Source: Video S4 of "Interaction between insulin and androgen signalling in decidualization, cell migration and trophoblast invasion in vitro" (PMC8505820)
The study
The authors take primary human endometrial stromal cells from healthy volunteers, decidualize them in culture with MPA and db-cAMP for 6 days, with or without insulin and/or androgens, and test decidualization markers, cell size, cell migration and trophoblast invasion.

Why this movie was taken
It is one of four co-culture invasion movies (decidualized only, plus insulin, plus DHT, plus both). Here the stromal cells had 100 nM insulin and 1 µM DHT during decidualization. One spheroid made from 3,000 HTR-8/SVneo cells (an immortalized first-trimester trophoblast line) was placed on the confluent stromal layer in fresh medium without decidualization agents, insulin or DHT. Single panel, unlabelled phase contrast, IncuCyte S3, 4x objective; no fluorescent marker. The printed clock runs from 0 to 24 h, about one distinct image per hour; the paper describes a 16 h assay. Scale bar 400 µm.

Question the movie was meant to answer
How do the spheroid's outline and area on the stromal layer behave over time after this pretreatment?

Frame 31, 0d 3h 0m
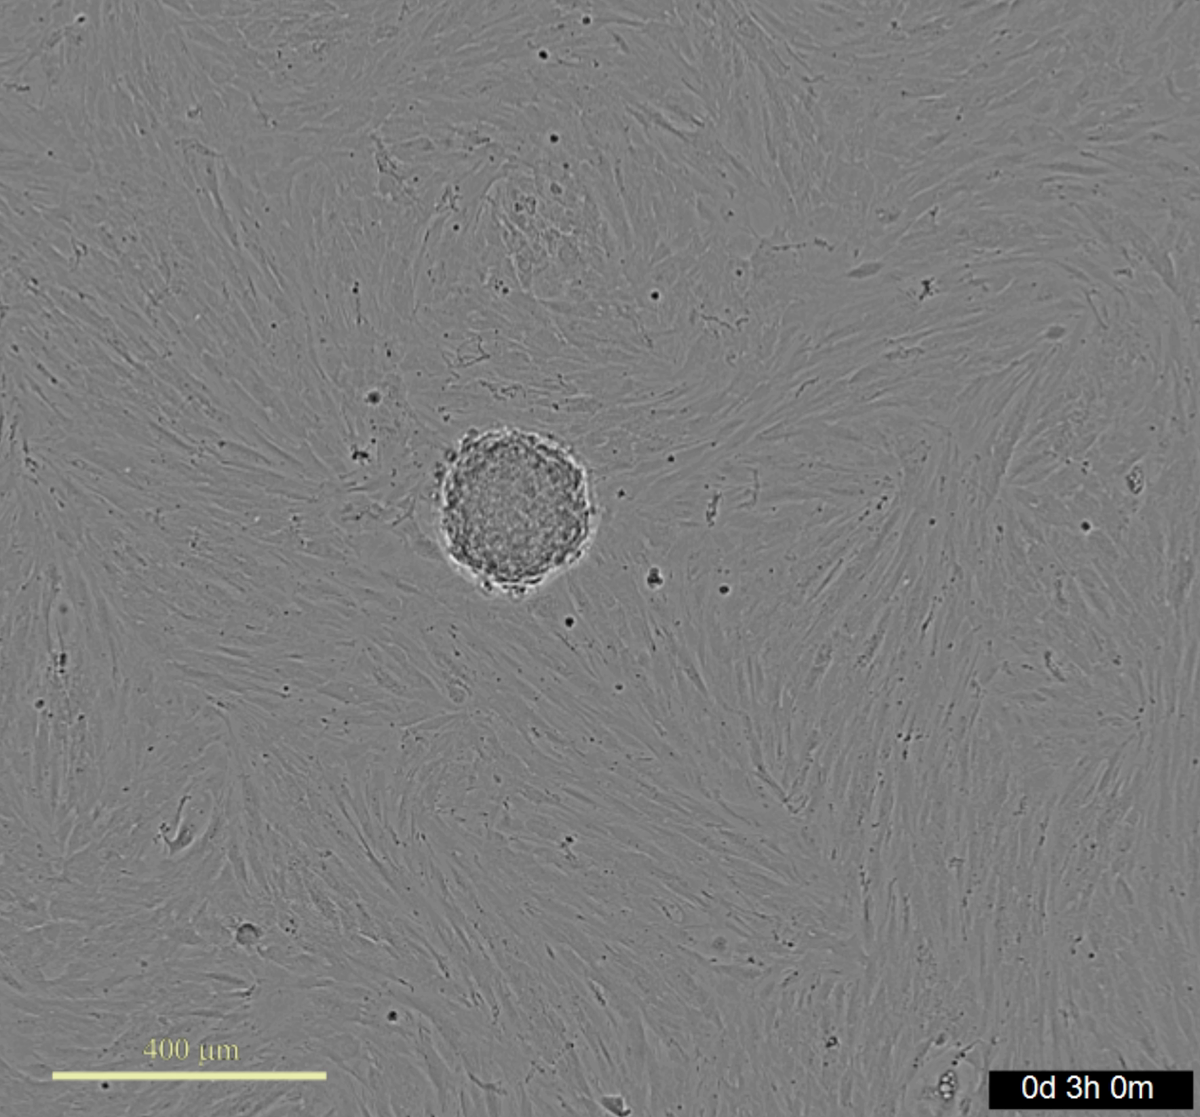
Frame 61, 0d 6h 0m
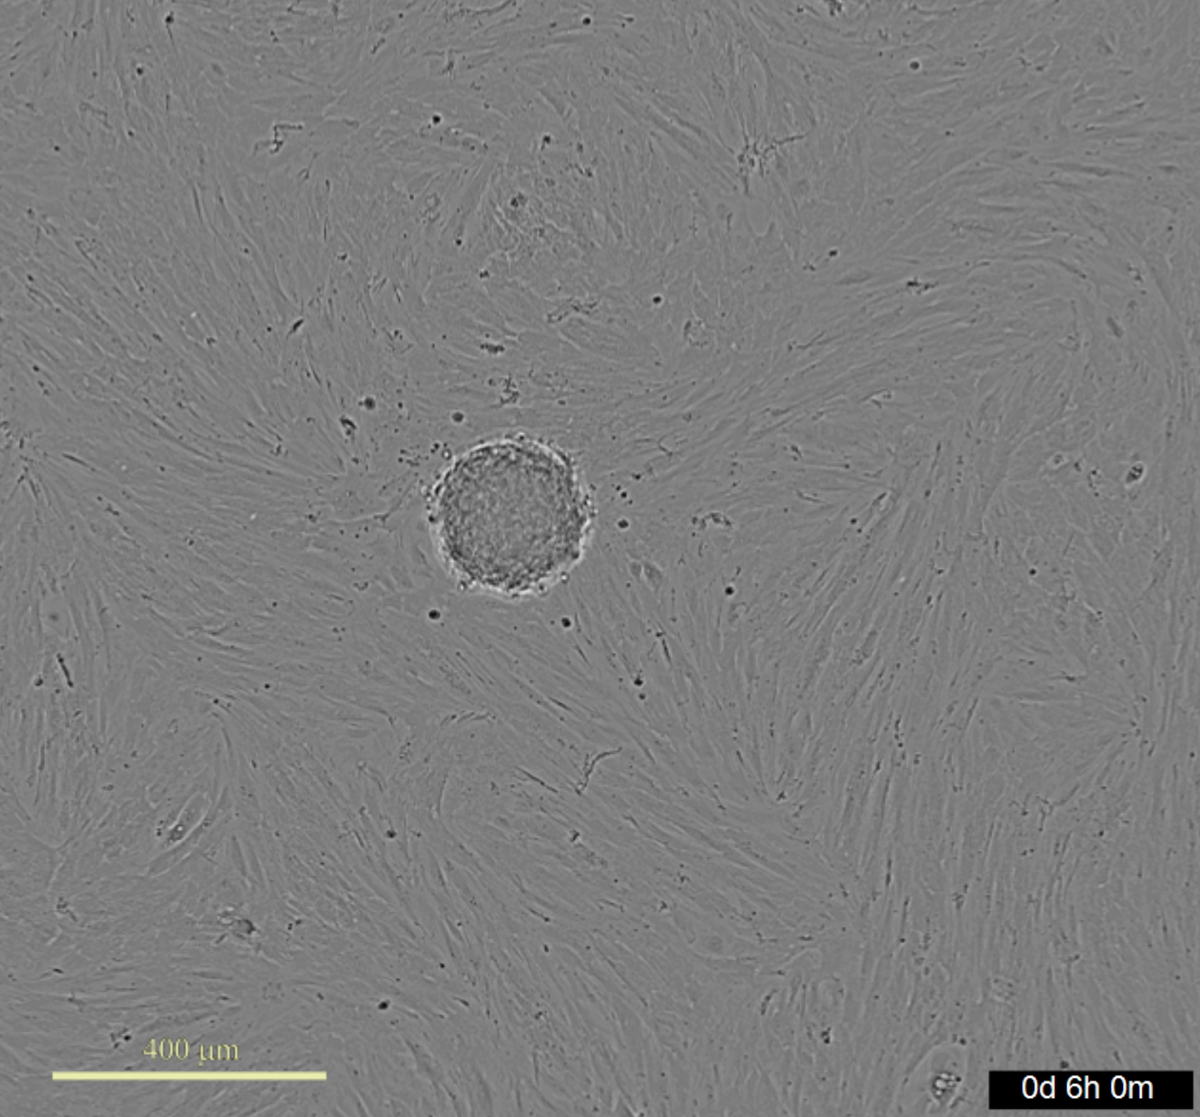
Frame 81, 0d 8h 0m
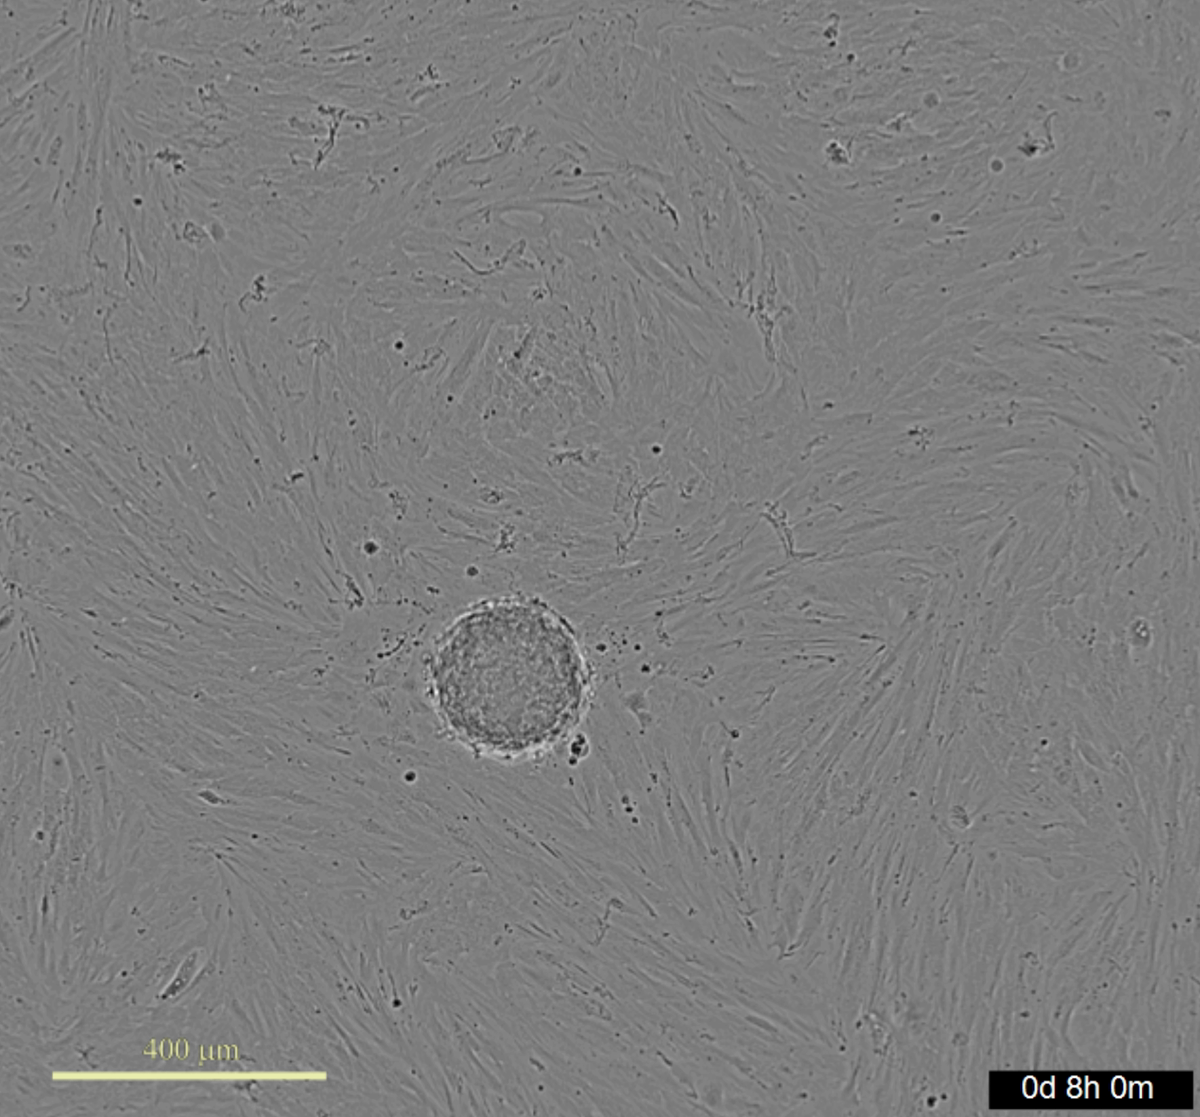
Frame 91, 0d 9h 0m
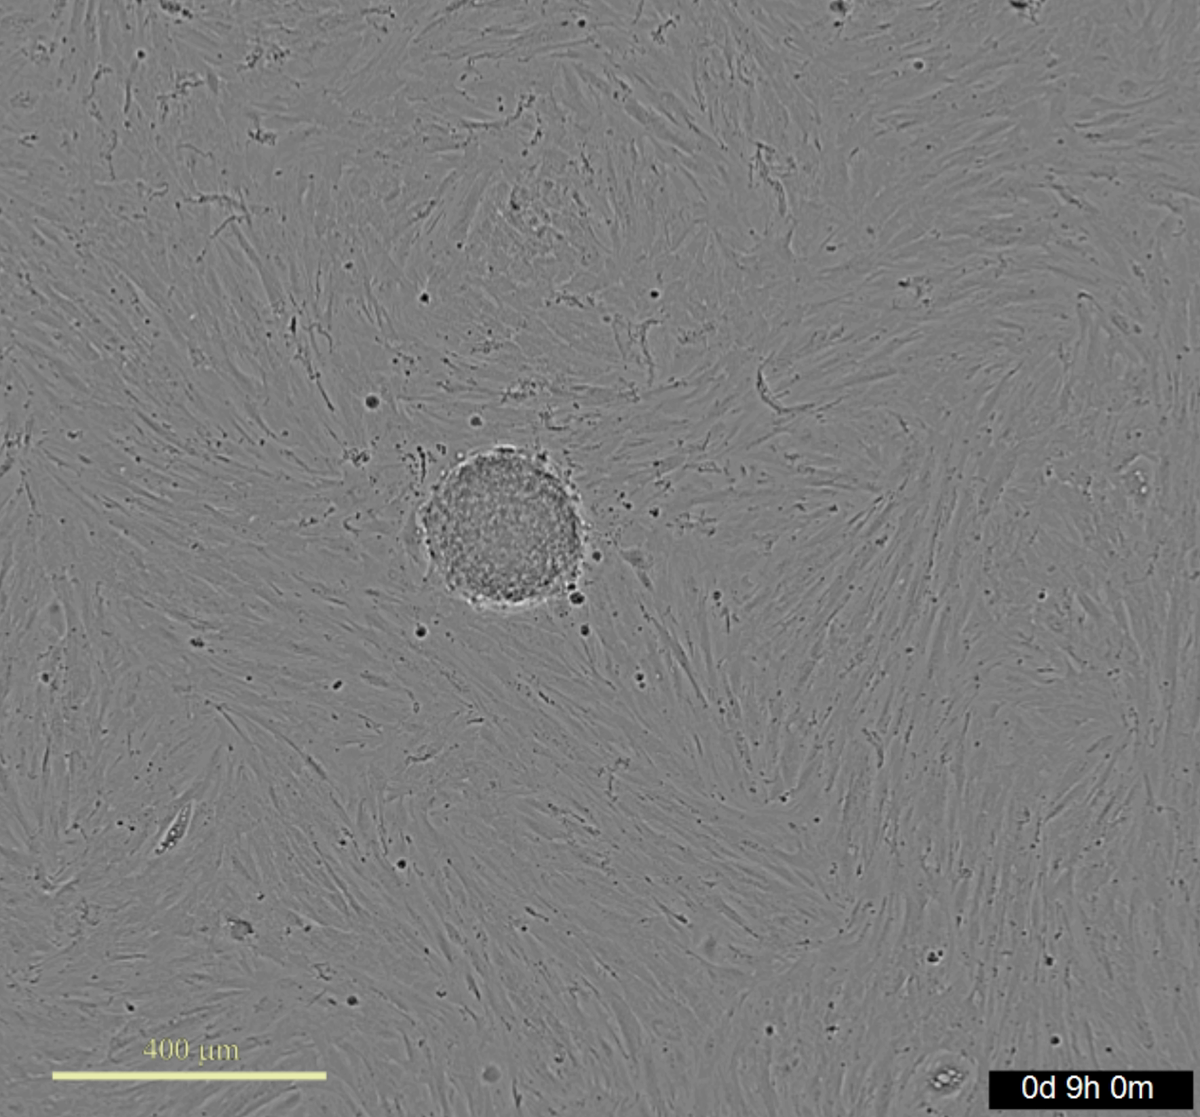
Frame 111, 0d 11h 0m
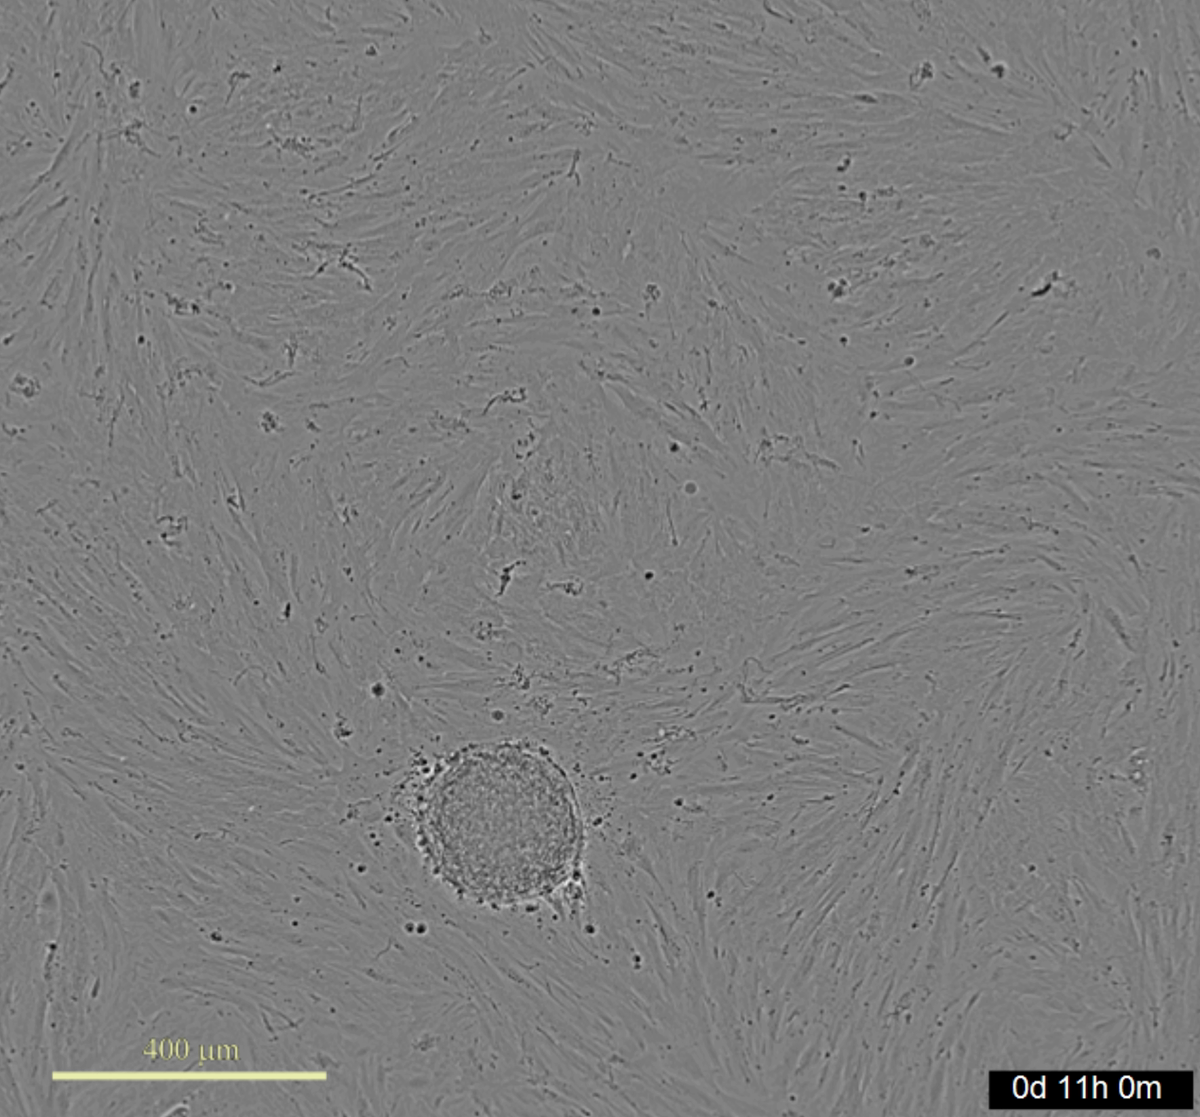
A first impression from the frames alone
Long lag after anchoring, then near-steady area growth; insulin pretreatment may lengthen the lag more than it slows spreading. Seen: the spheroid keeps its place from about 3 h but stays tall and about 235-240 µm wide until about 9 h. By the earlier measurements its relative area then goes from about 1.3 (11 h) to 1.6 (13 h), 2.0 (16 h) and 2.8 (24 h), roughly 0.10-0.15 starting areas per hour. Established: aggregates that wet an adhesive surface can spread in a similar way once cell-substrate adhesion outweighs cell-cell cohesion. Inference from the notes on the companion movies, which are not shown here: between passing 1.4 times and 16 h, the rates are about 0.18 per hour (decidualized only), 0.18 (DHT), 0.14 (insulin) and 0.15 (this movie), while the onsets differ by 4-5 h. A single 16 h area would mix these two effects. A gate on adhesion or cohesion, rather than weak motility, would then be the main lasting effect of insulin. One spheroid per condition makes this only suggestive.

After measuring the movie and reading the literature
Late spreading on insulin-treated layers; lag-only unproven
In the four posted movies, one per treatment, trophoblast balls began spreading later on the two insulin-treated stromal layers than on the two others, but the paper's five-donor averages also show slower growth after insulin, so a longer wait alone does not explain the effect.

A ball of trophoblast cells placed on a stromal layer first sits, then flattens and spreads. The first reader saw a long sit in the insulin + DHT movie and proposed that insulin mainly postpones spreading rather than slowing it. The deciding test, separate onset and slope fits in replicates from all donors, cannot be run on public data.

The sitting phase is real. Traced hour by hour, this spheroid hardly grows until 8-9 h, then grows nearly steadily to 1.9 times its starting area at 16 h and 2.4 times at 24 h. Debris blurs the onset; resistant measures give 8-10 h.

Among the four movies, one spheroid each, both insulin cases start later (7.9 and 8.7 h) than both others (3.4 and 5.4 h). That order has a one in six chance of arising by luck. Slopes are 0.152 and 0.113 against 0.165 and 0.164 starting areas per hour. One of two insulin movies is nearly pure delay; the main movie is late and slower, though over a fixed 12-16 h window all four are similar, which favours the reader.

Two measurements weaken the delay. The decidualized-only onset is inflated by debris; by eye its rim opens at 6-7 h. And the insulin-only spheroid rolled over the stroma until 3 h, so its lag from settling is perhaps no longer than the control's. The main spheroid, contrary to the reader, was in place from the start; the field shifted and carried it.

Five donors are plotted in the paper at 12 and 16 h (Figure 3, Table S3). The mean gain is 0.44 per hour without additions, 0.37 with DHT, 0.23 with insulin and 0.24 with both: lower with insulin in two of two comparisons. A pure delay before straight-line growth predicts equal gains. The straight-line start is not later with insulin alone, but is two hours later when insulin is added to DHT, which agrees with a partial delay. Significance depends on unknown donor pairing (p from 0.002 to 0.37).

So late starting is seen; lag as the main effect of insulin is not established, and rate appears to fall as well. The adhesion or cohesion gate is untested. The paper reports reduced area, neither lag nor rate. Delayed, adhesion-dependent, near-linear spheroid spreading is known from wetting work (PMC12442610). What is new is small: an hourly split into lag and rate for one spheroid per treatment.

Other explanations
Not mutually exclusive, so the figures do not add to 100%.
1. Insulin lengthens the lag more than it slows spreading (reader). For: V2 versus V1 and V3; near-equal 12-16 h slopes in all four movies; later donor onset when insulin is added to DHT. Against: V4 is slower from 1.4x to 16 h; donor mean gain falls in 2 of 2 comparisons; no later donor onset with insulin alone. About 20% as a general effect.
2. Spheroid-to-spheroid variation and late settling. For: V2 rolled until 3 h; V1 and V3, both without insulin, differ in onset by 2 h; extrapolated donor onsets vary by at least 2.4-5.2 h SD within a treatment (unstable). This meets the reader's own refutation condition in form. Against: V4 settled early and started late; V3 settled late and started at 5.4 h. About 40% as the cause of most of the V2 delay.
3. Clock or imaging artefact. Against: the files share stage jumps (12-14 h in all; 7-12 h in V1, V3, V4), so one run. Loading order is unknown. Under 5% (inference).
4. Adhesion or cohesion gate (wetting). Compatible with the lag; nothing here measures adhesion or cohesion. Cannot tell.
5. Stromal secreted or surface change (PROK1, CX43, TIMP3). Compatible with lag or rate; untested.

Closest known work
Nearest: PMC8505820 (source, opened): the same spheroids and the reduced 12/16 h area. What is left as new is only the hourly curve split into lag and rate, in one spheroid per condition.
PMC12442610 (opened at passages): breast spheroids on adhesive substrates; a delayed switch to linear spreading in controls, and delayed wetting with sparser ligand or on laminin-rich substrates. Same: late, then near-linear spreading that depends on adhesion. Differs: no stroma, hormone or trophoblast.
PMC5742737 (opened at passages): same group; insulin raises PROK1 in decidualizing stroma; HTR-8 spheroids in gel with PROK1. Differs: no stromal co-culture or lag in the passages read.
PMC10694112 (opened at passages): senescent mesothelium changes both adhesion and movement of cancer cells; single cells, opposite direction.
PMC7077604 (abstract in search only): DHT potentiates insulin's rise of PROK1.
PMC6433002 (abstract only): H19/ITGB3 changes HTR-8 spheroid adhesion.

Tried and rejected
Plain threshold segmentation: a check returned nothing and a check leaked into debris and the V1 fibre, so polar tracing replaced it. V1 after 17 h is unreliable because of the fibre and the 210 px search limit. Equivalent-radius fits keep V2 and V4 latest at the strict threshold, but at the looser one V4 drops to 5.2-6.1 h because of debris, which overlaps V3 (4.4-4.7 h) within error. Disc tracking of spheroid position wandered once spreading began; only early positions and stromal shifts were used. Individual-donor slopes were rejected as evidence because donors cannot be matched between panels. Searches found no kinetic report for spheroids on endometrial stroma.

